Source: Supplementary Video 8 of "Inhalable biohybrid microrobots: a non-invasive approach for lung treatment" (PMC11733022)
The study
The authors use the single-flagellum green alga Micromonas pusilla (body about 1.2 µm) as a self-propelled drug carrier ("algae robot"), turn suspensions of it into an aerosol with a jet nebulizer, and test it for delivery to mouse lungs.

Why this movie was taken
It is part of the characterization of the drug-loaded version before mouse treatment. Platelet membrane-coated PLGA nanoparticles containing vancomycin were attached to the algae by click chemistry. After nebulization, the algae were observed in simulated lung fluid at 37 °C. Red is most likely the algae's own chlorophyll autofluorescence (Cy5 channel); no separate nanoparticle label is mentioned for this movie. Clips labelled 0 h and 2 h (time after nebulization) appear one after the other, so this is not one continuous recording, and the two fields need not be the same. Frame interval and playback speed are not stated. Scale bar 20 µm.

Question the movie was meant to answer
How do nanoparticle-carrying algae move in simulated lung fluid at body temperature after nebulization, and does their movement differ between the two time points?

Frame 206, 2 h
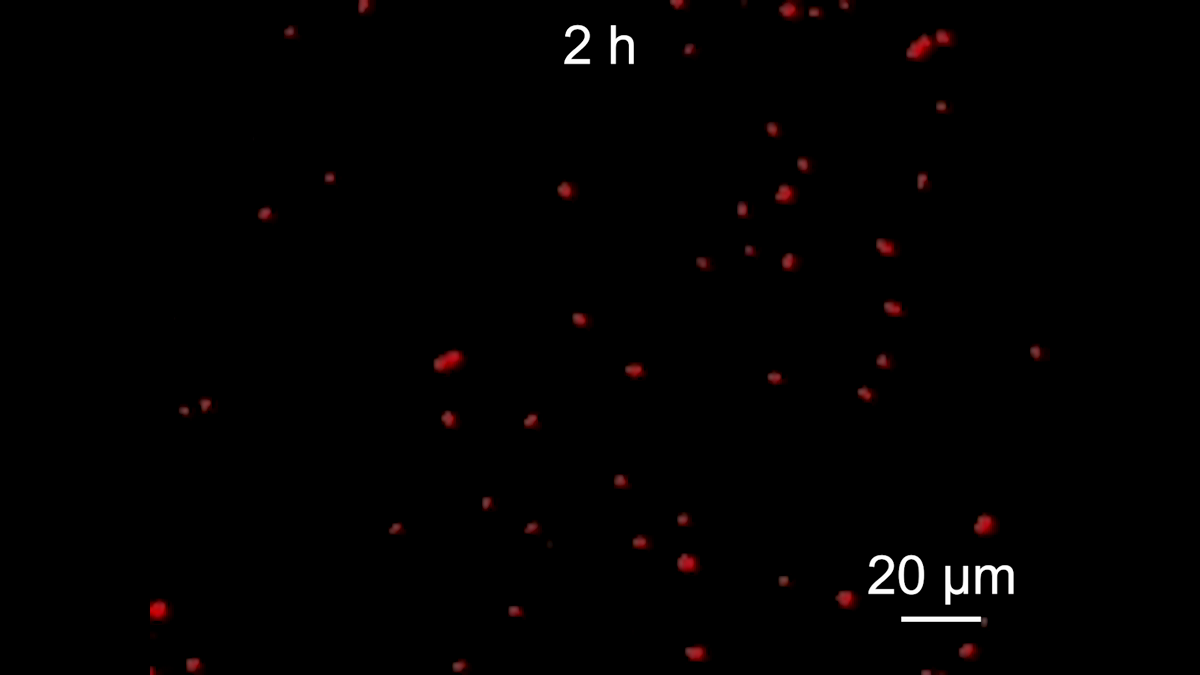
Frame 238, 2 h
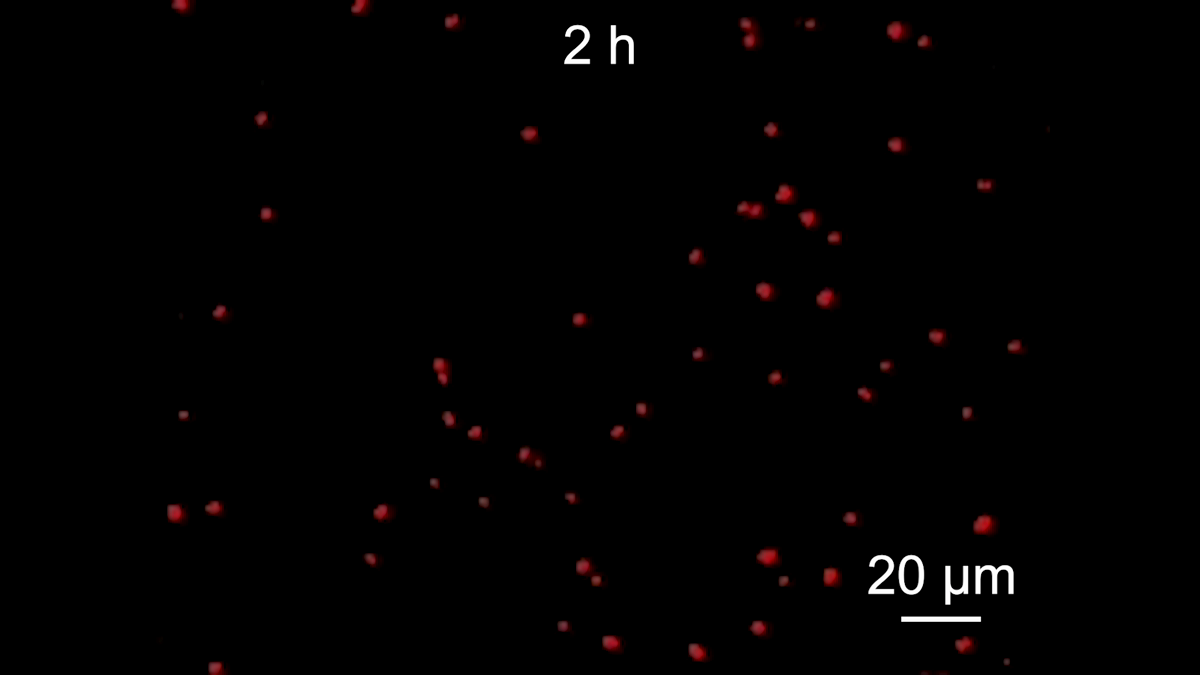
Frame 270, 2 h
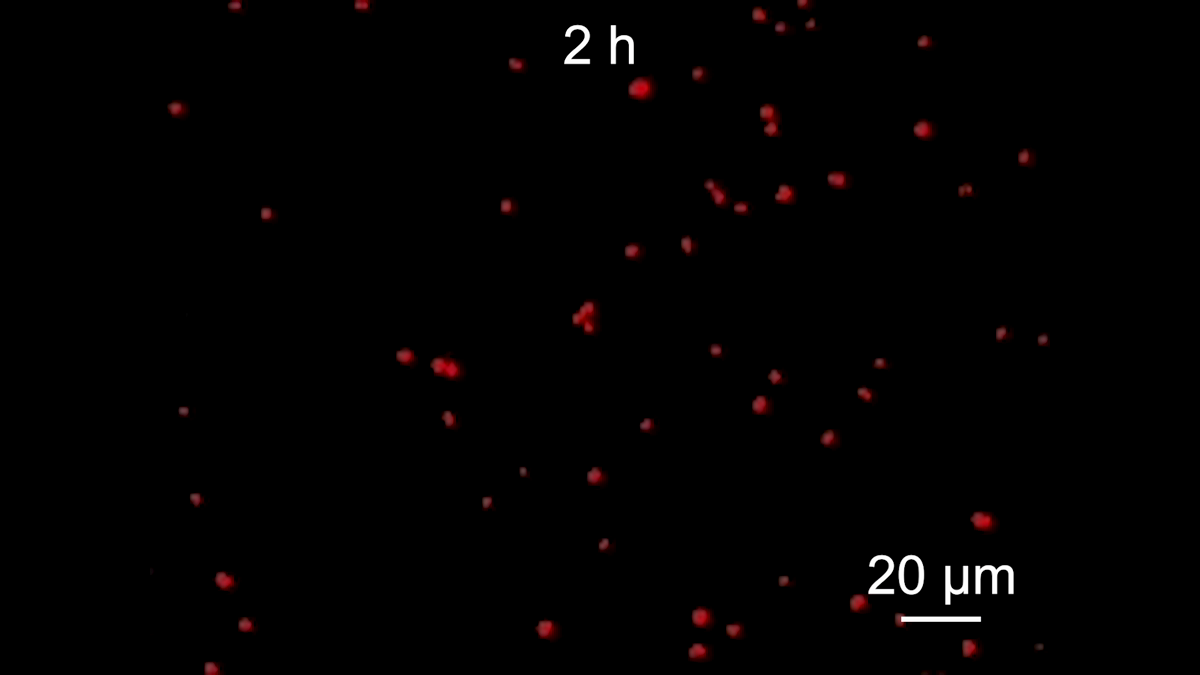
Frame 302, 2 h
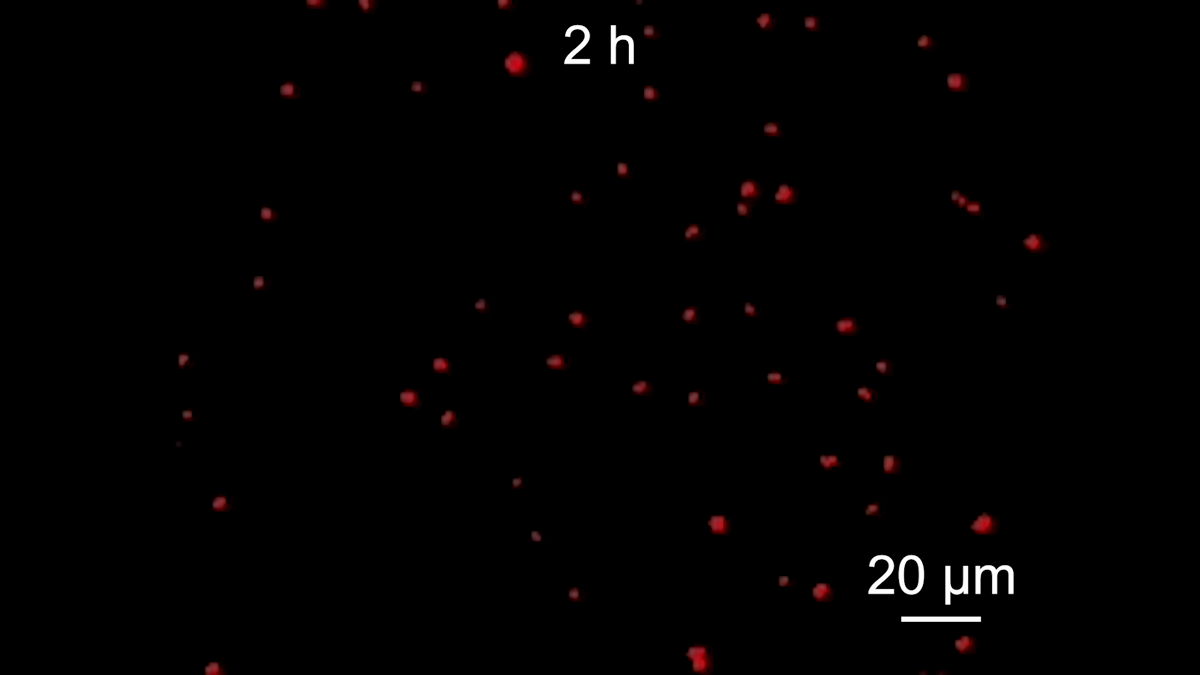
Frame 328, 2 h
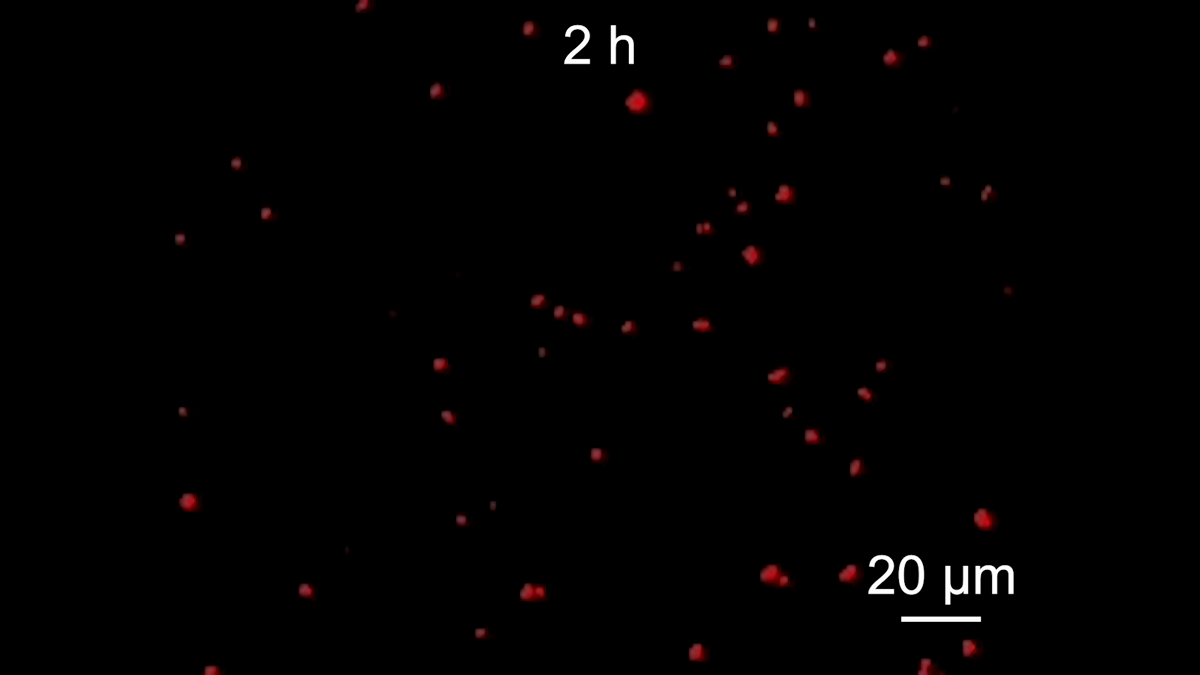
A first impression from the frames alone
A cell parked for most of the 2 h clip suddenly swims away. Seen on the contact sheets: one cell stays within about 1 µm from frame 206 to 291. By 298 its place is empty, and a cell of similar brightness lies about 9 µm away, moving on by about 5 µm by 302 and 7 µm by 306, on a clockwise bend. The first step already matches the usual swimming pace at 2 h. Inference: it was parked or weakly attached with a usable motor, then released or restarted abruptly. The notes counted such cells as stationary and did not report this departure. It means some of the immobile fraction at 2 h is reversible, so counting still cells as dead would underestimate carrier viability.

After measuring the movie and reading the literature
One parked alga swims off; looks ordinary
In the 2 h clip, 1 of 15 algal cells followed as still from the first frame starts swimming by itself, and one neighbour swims in, parks and leaves, so stillness was reversible in two cells; the cause is untested, and the paper already shows that most still cells are alive.

What is missing comes first. The flagella and the glass cannot be seen, the frame rate is not given, and the possible repeats in other movies were not checked by eye. The cause is therefore untested.

What is seen is small and real. In the 2 h clip, 1 of 15 sites followed as still from the first frame released its cell; the other 14, three of them at the image edge, stayed occupied throughout. The cell that left, A, was detected in every frame from 206 to 290 within about 1 µm of its site, started at 291-293 and was 9.6 µm away by 298. It then swam a clockwise arc at 1.4-1.7 µm per frame, against a median of 1.43 for mobile tracks. Crops show one spot, no fade and no passer-by, and the nearest cell was 10.5 µm away.

A second cell, B, swims in, stops at about frame 267, creeps about 4 µm and leaves at about 320-324. So two cells had reversible stops. A third candidate was a swap.

Loose surface contact (about 50%) and a pause of the beat (about 40%) are hard to separate. A moved less than a hand estimate for a freely diffusing cell, which favours contact. B's creep speaks against firm attachment. A's jitter before release was of the same order as that of cells that never left, so nothing shows that its motor was running.

I find no established link to heat, cargo or nebulization. Time at rest rises from 4% at 0 h to 41% at 2 h, but 22 °C clips gave 24-40% with another detector and criteria. Automatic departures appeared in all 10 of those clips, yet most in crowded ones, with double counts and no visual check. A cell hovering at 0 h may have been swimming along the optical axis.

The reader's warning about counting still cells as dead does not apply. The paper measured viability by SYTOX, and Supplementary Fig. 31 shows about 95% viable with about 52% motile at 2 h. A pause could affect the motile ratio, scored in 2 s segments, but at an assumed 30 fps only A's dwell (at least 2.9 s) exceeds 2 s; B's (about 1.8 s) does not.

The nearest paper opened, PMC7616082, describes spontaneous stop and run in another green flagellate. What remains new is two sightings in Micromonas. Figs. 1, 3 and 4 and several supplementary figures were not opened. The finding is real, but ordinary.

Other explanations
1. Spontaneous pause and restart of the beat without attachment: about 40%. For: B creeps while stopped; stop-run gaits exist in another green flagellate. Against: A moved less than free diffusion would predict (estimate only).
2. Swimming along the optical axis, looking parked in projection: about 5%. Against for A: no defocus ring and similar brightness while parked. Open for the 0 h hoverer, which has a ring.
3. Identity swap: about 2% for A. Full-rate frames and the empty neighbourhood speak against it; a swap did explain another candidate.
4. Knocked loose by a passer-by: about 2%. No visible cell came within about 10 µm; unlabelled objects cannot be excluded.

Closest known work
Nearest opened: PMC7616082 (passages). An octoflagellate alga alternates runs of about 1 s with stops of about 10 s and restarts spontaneously through a brief 'shock'. Same: spontaneous stop and restart in a green flagellate. Differs: species, flagellar number, cargo and heat; no shock was looked for here. Left as new: only two sightings in drug-loaded Micromonas, with the mechanism unknown.
PMC7582954 (abstract only): Dunaliella stuck to glass by its flagella and detached with an infrared trap. Same: living algae held reversibly. Differs: release was forced.
PMC11733022 (source, passages and three figures opened): live but non-motile cells at 2 h; no single-cell release in what was read.
Searches for Micromonas pauses gave no direct match.

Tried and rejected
- Track 20 at (784,194), an apparent stop at about frame 298: identity swap; a parked cell was already there.
- 0 h track 57 near (375,306): a bright swimmer crossed a dim, defocused cell.
- Frozen or spliced frames: only at clip edges. Larger differences recur about every fifth frame at 0 h, as if frames were dropped; not seen at 2 h.
- A first script failed on a blank frame; frames 198 and 205 are blank and were skipped.
- A link to heat: tracked time at rest is 4% at 0 h and 41% at 2 h, which would fit, but the 22 °C clips give 24-40% with a different detector and criteria, so the link is not established.
- Unverified and not counted: (1000,333), top-edge sites and all Video 4 and 5 candidates.

